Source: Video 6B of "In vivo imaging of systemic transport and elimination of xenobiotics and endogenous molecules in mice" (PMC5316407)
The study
The authors use two-photon microscopy in anaesthetised mice to follow fluorescent compounds through intact liver, kidney and intestine.

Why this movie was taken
It follows fluorescein-labelled dextran (10 kDa, 30 mg/kg, green), injected into the tail vein, in the exposed liver of a wild-type mouse. Red is fluorescent wheat germ agglutinin, injected beforehand, which preferentially binds sinusoidal endothelial cells and so marks the sinusoid network (a figure legend instead calls the red membrane-targeted tomato; the supplement says wheat germ agglutinin). Blue is not explained for this movie; it is probably the nuclear dye Hoechst. Single panel, 40x water objective. The printed clock runs from 0 to 116 min over 225 frames, roughly 30 s apart. Scale bar 20 µm.

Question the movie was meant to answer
Where in the liver tissue does the injected dextran signal appear, when, and how does it change over time?

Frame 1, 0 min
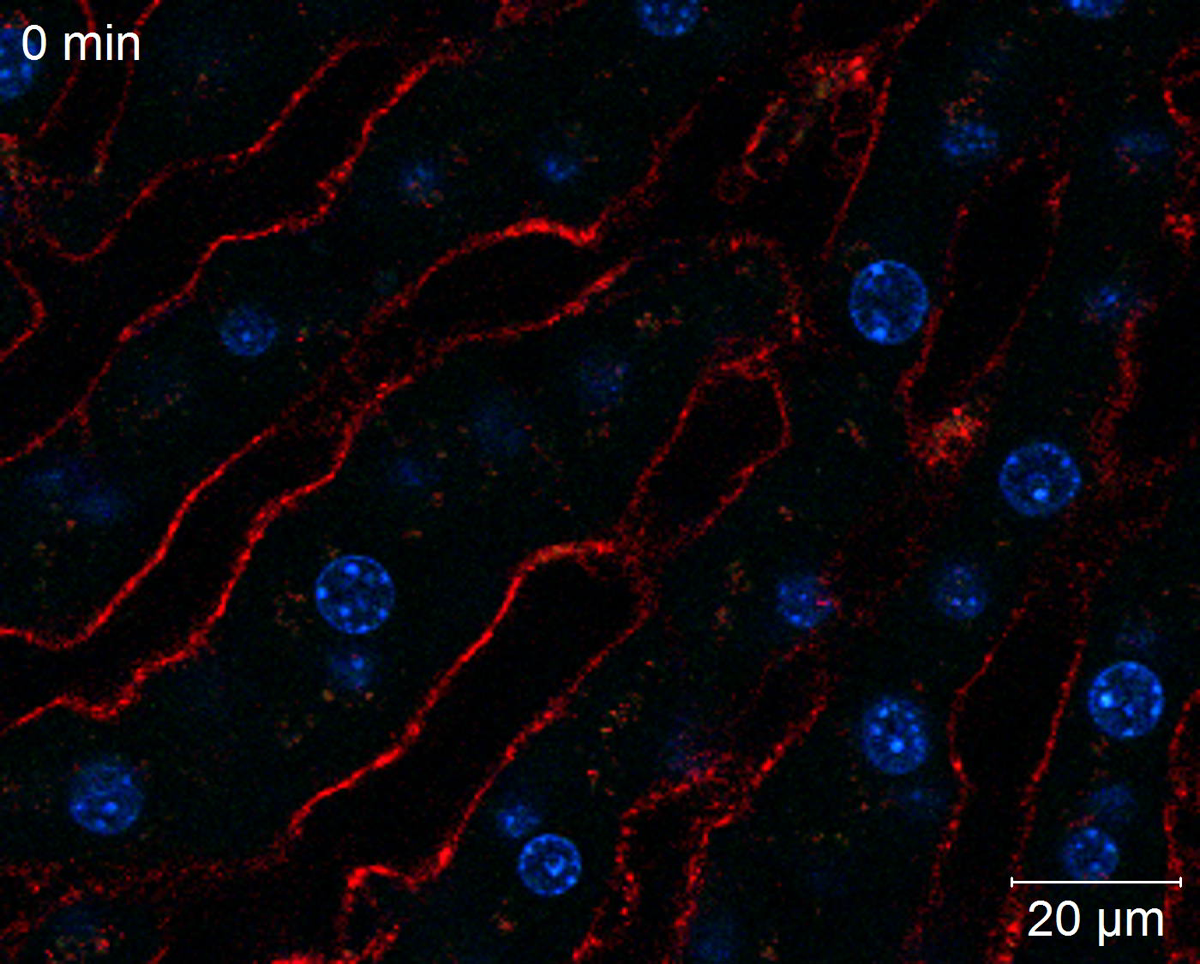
The liver here is arranged as plates of hepatocytes, one or two cells thick, separated by blood-filled sinusoids. Wheat germ agglutinin outlines the endothelium as paired, roughly parallel walls that branch and rejoin. Between them lie hepatocytes, recognisable by large round nuclei (probably Hoechst-stained) with the bright chromocentres typical of mouse cells; their own borders and the bile canaliculi between them are unlabelled.

In normal liver, sinusoidal endothelium is fenestrated and lacks a continuous basement membrane, so plasma solutes reach the space of Disse and the hepatocyte surface. A 10 kDa dextran is only a few nanometres across, far smaller than a fenestra, and has no known dedicated hepatocyte transporter. The experiment therefore asks whether it stays in the blood, is taken up by endocytosis into endothelial cells, Kupffer cells or hepatocytes, or reaches bile, while the kidney clears it from plasma.

At this moment the tissue is at baseline: the sinusoid lumens are dark, so no detectable dextran has arrived. Hepatocytes already contain sparse granules that emit in both the lectin and dextran channels, probably autofluorescent lysosomes or lipofuscin. A few brighter clumps along the sinusoids may be Kupffer cells holding lectin. Later dextran puncta must be judged against both.

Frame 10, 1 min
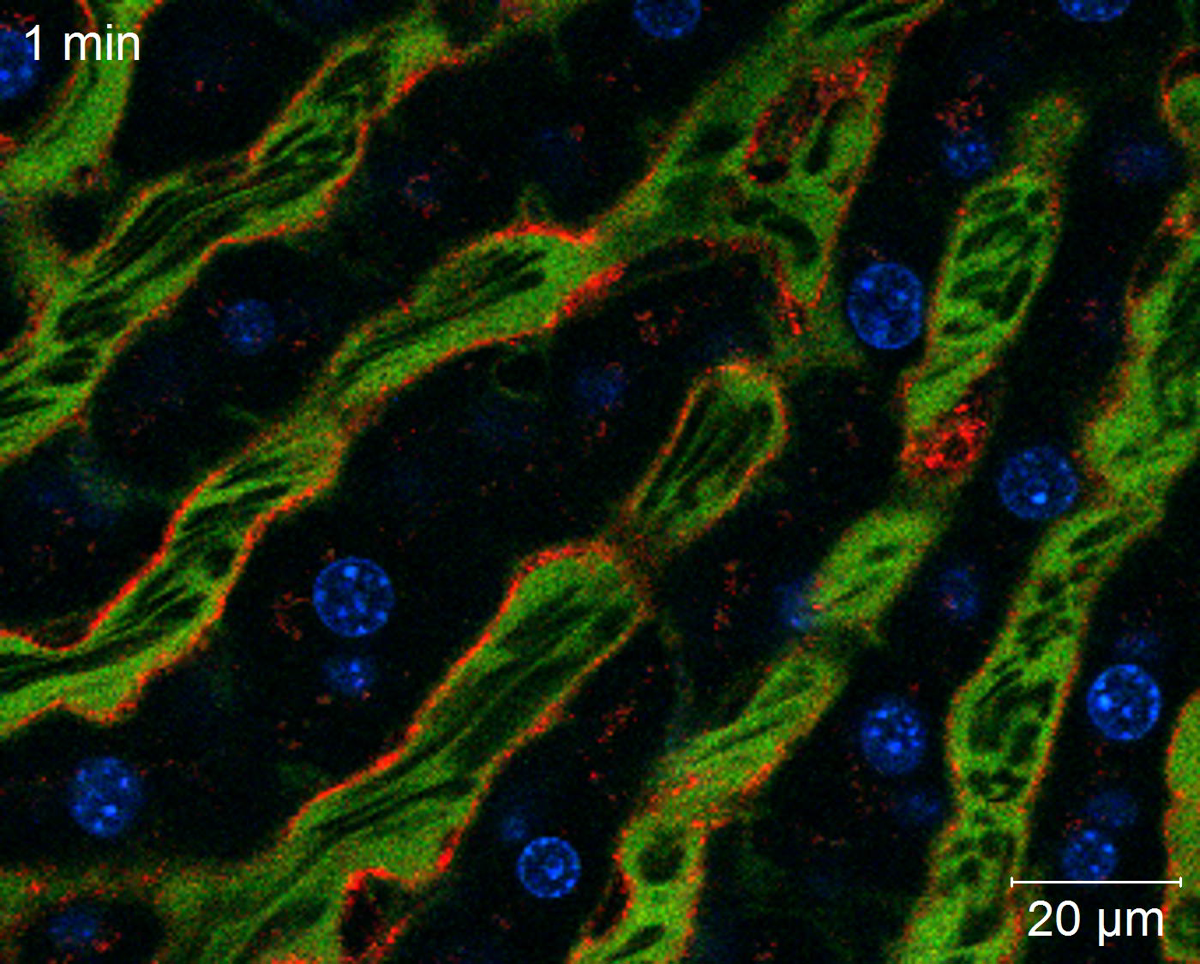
Dextran has reached the liver in the plasma, filling every sinusoid in view abruptly, within about a minute on the clock. Some channels lagged slightly before the signal evened out, as expected when a bolus mixes into the circulation. Blood cells, probably mostly erythrocytes, exclude the dye. They appear as streaks in some sinusoids, where they move during the scan, and as more compact outlines in others, probably because flow there is slower. The vessels are therefore perfused.

Faint dextran also extends beyond the lectin-marked endothelium as short spurs and threads between hepatocytes. This fits passage through fenestrae into the space of Disse and its intercellular recesses; bile canaliculi are less likely this early. Hepatocyte interiors stay dark, so there is no detectable uptake yet.

Plasma flows around the lectin-rich clumps, which exclude dextran, supporting their identity as intrasinusoidal cells, probably Kupffer cells. The hepatocyte granules keep the same weak dextran-channel emission they had before the injection, which supports autofluorescence and gives a stable baseline against which uptake can be judged.

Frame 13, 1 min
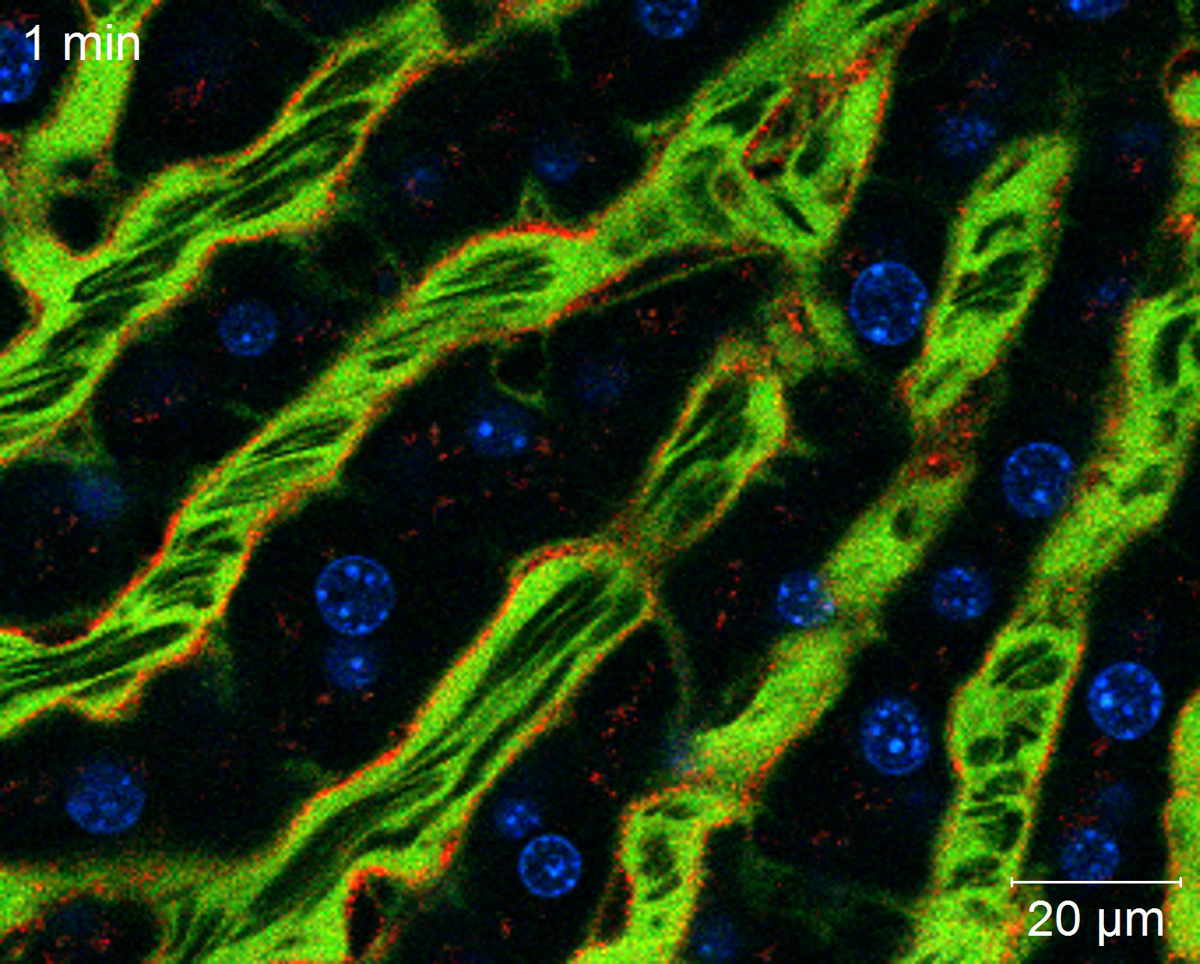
Plasma dextran is still rising before the clock leaves 1 min, probably because the injection is continuing or the bolus is still mixing. The signal climbs in all the sinusoids together, while the lectin-marked endothelium and the nuclei do not brighten to match, so a general gain in brightness is unlikely, though a change in the dextran channel alone cannot be excluded. Erythrocyte-like shadows keep changing from frame to frame, so perfusion continues.

The extravascular threads brighten along with the plasma. One runs just outside a sinusoid wall, another passes between hepatocytes from one sinusoid toward the next, and a third curls around a dark, unlabelled body, possibly a stellate cell or its lipid droplet. Rapid exchange through fenestrae into the space of Disse and its recesses would explain this, and endocytosis would not be needed. Hepatocyte interiors remain dark.

The probable Kupffer cell that fades has more likely slipped out of focus than lost lectin, since nearby nuclei shift too.

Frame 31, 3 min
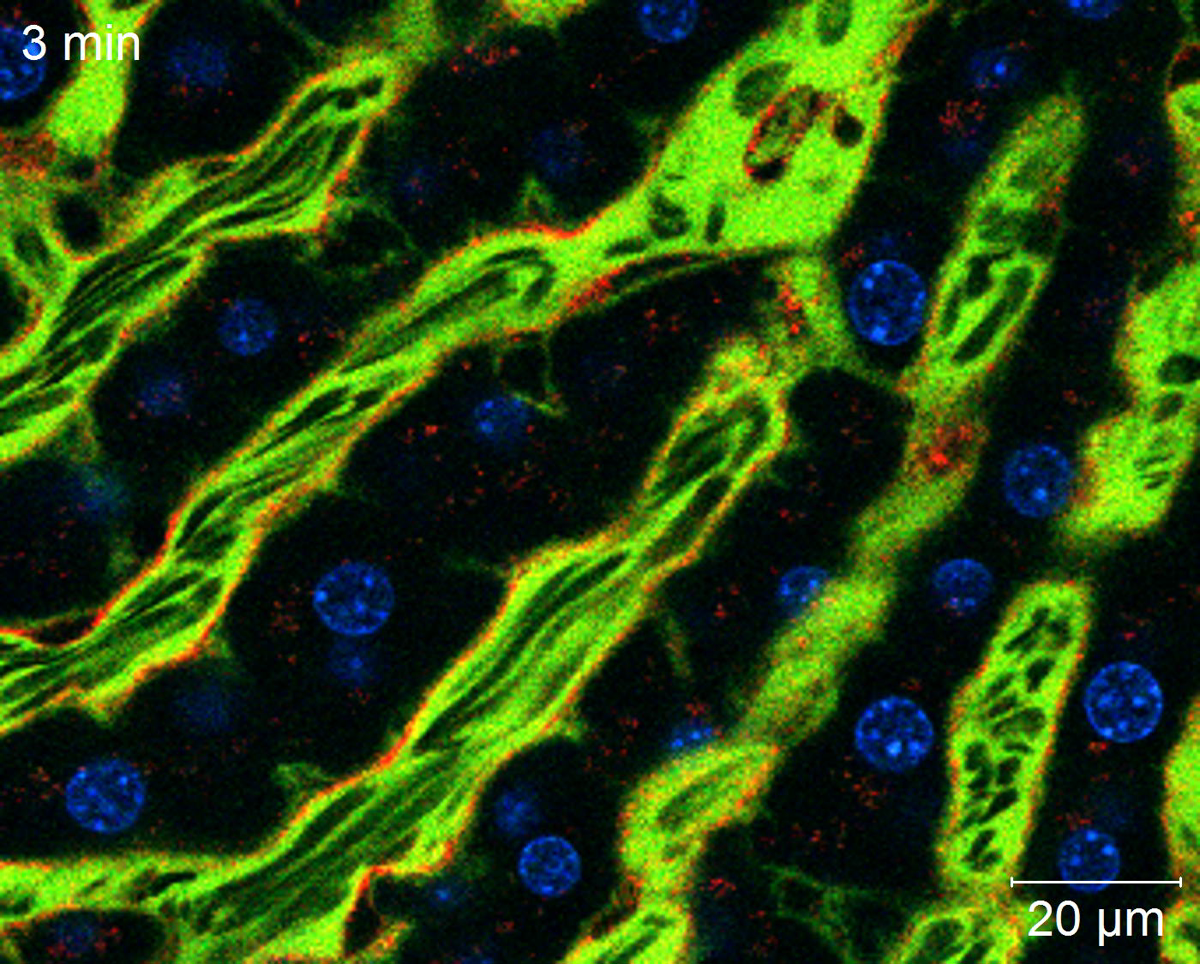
Plasma dextran first levels off and then climbs again: it stays roughly constant from late in the first minute to about 2 min, then rises by roughly 15% by 3 min. Nuclei and granules do not brighten with it, so this belongs to the dextran channel; late mixing or a continuing injection could explain it, though a detection change in that channel cannot be excluded. The display is now close to saturation, so the true peak could be higher. Perfusion continues, because the blood-cell shadows are constantly replaced. A ring-shaped shadow with a dextran-bright centre, seen briefly in the wide junction, fits a biconcave erythrocyte face-on.

The extravascular threads persist without spreading into hepatocyte interiors. This fits early exchange with the space of Disse and its recesses, with no detectable uptake yet.

The probable Kupffer cell comes back into view and then blurs again, supporting the focus explanation. When sharp, it shows granular lectin around a dark round area, probably its nucleus. This suggests internalised lectin, but no distinct dextran granules are visible.

Some sinusoids appear to join and others to separate while nearby nuclei also change. The optical plane is probably shifting through a branching network, so these gaps need not mean closed vessels.

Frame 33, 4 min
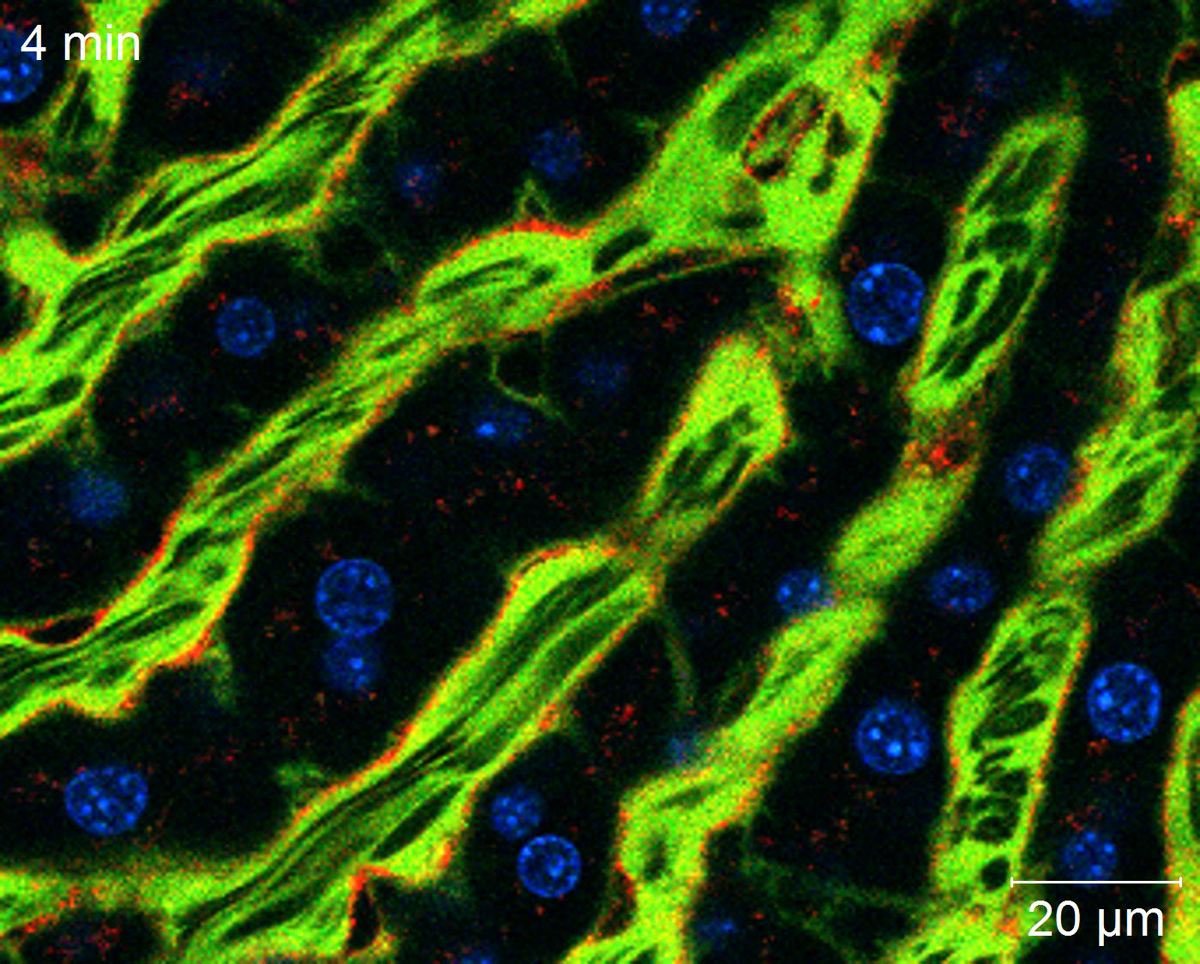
Plasma dextran remains near its plateau into 4 min, and hepatocyte interiors stay dark, so there is still no detectable uptake. The perisinusoidal threads, including the one curling beside a hepatocyte nucleus, keep roughly the same reach. This fits a small extracellular space already exchanging with plasma rather than dextran progressively entering cells.

Flow remains uneven across the network. Blood cells appear as long streaks in some sinusoids but as compact, crowded shapes in others, probably because they move more slowly there. The wide junction briefly holds almost cell-free plasma before blood-cell shadows return.

A lectin-rimmed cell in that junction stays in place as the blood cells around it change, so it is probably adherent, consistent with a Kupffer cell. Dextran-level signal lies within its outline, but this could be plasma in folds or above and below the cell, and does not establish uptake. The apparent sinusoid gaps open and close with nuclear focus, again pointing to a shifting optical plane.

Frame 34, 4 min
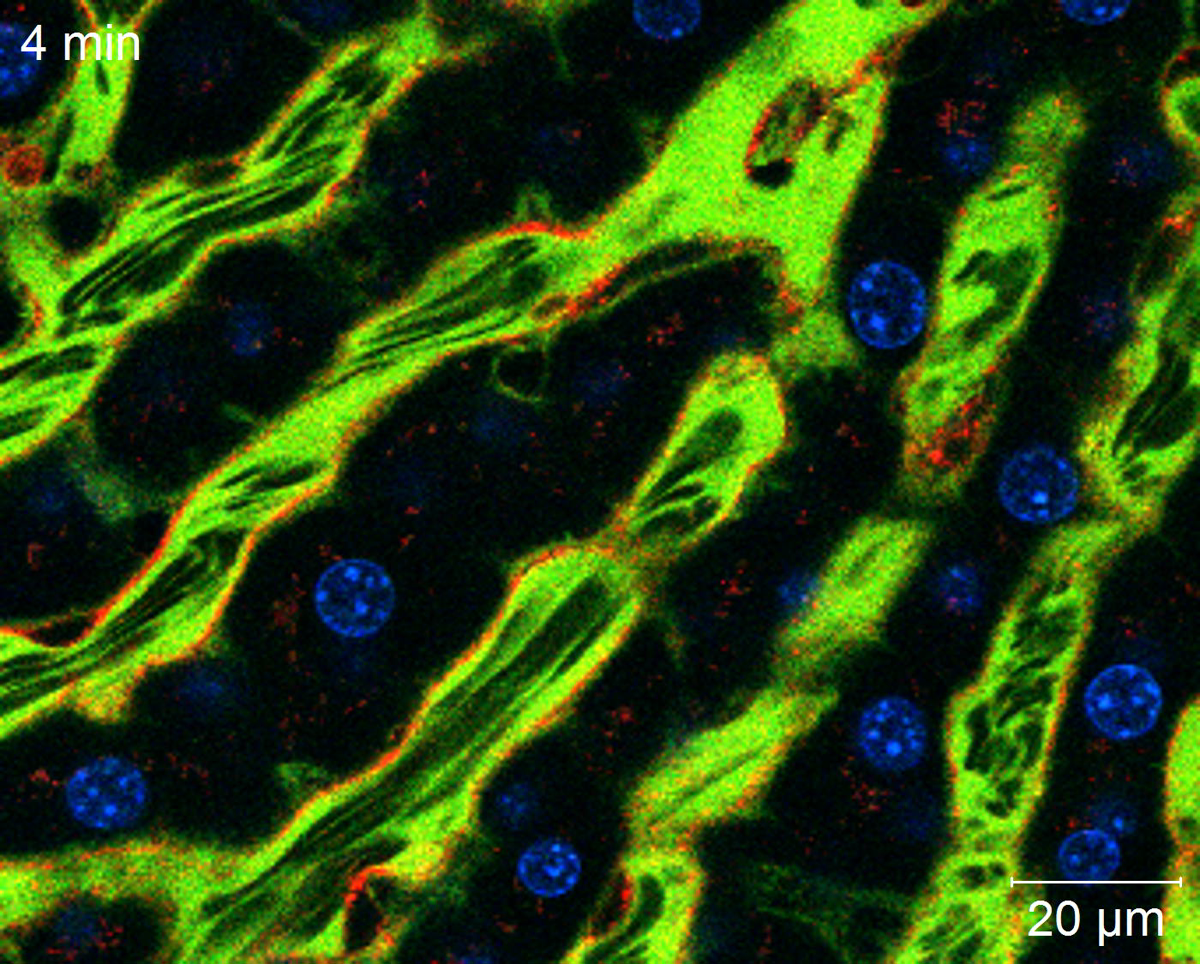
Plasma dextran holds at its plateau, and hepatocyte interiors remain dark, so there is still no detectable uptake. The perisinusoidal space keeps its signal too: the thread that curled beside a hepatocyte now closes into a small loop around an unlabelled body. Because nearby nuclei fade at the same time, this is probably a new slice through the same recess rather than dextran spreading.

The wide junction again carries nearly cell-free plasma while its lectin-rimmed cell stays put, which strengthens the case for an adherent, probable Kupffer cell. A dextran-free round area at one end of it is now sharply outlined. It has been there on and off since about 1 min while blood cells passed, so it is more likely part of this cell, such as a vacuole or an unstained nucleus, or something stuck to it, than a passing blood cell.

In the neighbouring sinusoid, the probable Kupffer cell shows more lectin granules and no distinct dextran granules. The dark area inside it lacks the nuclear dye seen in hepatocytes, so my earlier reading of it as a nucleus is less certain. The break in the sinusoid beyond it probably reflects the shifting optical plane.

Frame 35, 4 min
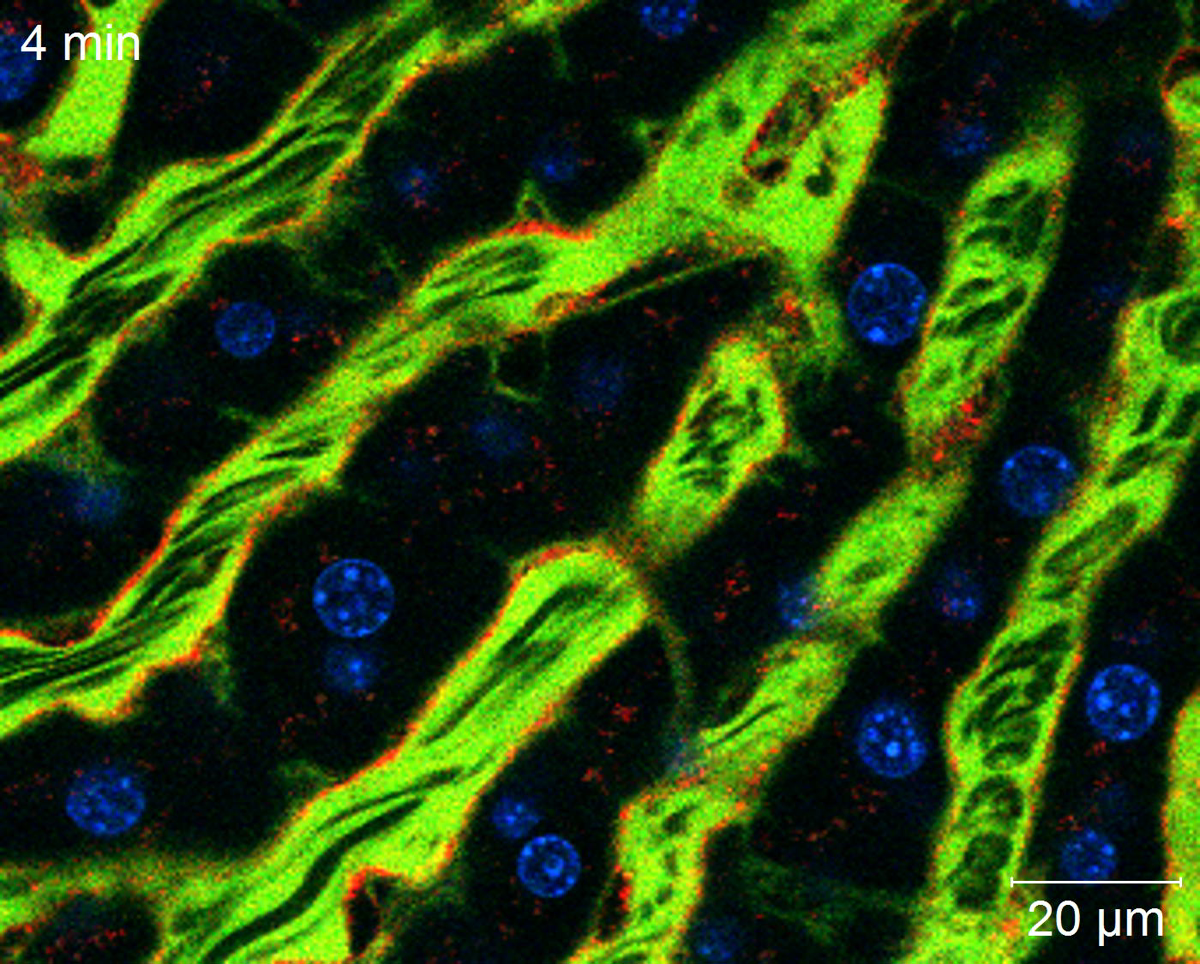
Plasma dextran is still at its plateau and hepatocyte interiors stay dark, so the distribution has not visibly changed: dextran remains in plasma and the extracellular recesses open to it. The thread leaving the rounded end of one sinusoid now runs between hepatocytes almost to the next sinusoid, and the small loop has become a branched thread. Several nuclei sharpen at the same time, so a shifted plane through an existing network of recesses is likelier than dextran advancing. A faint nucleus at the thread's far end could belong to a stellate or endothelial cell, but is too blurred to assign.

Blood cells have re-entered the wide junction as compact shadows around the lectin-rimmed cell, which stays put. The dextran-free area at its end is less sharp but still in the same place, as a fixed vacuole or nucleus would look when the plane moves.

A second nucleus appears close to a hepatocyte's sharp one, possibly within one binucleate cell, though unlabelled borders leave this open.

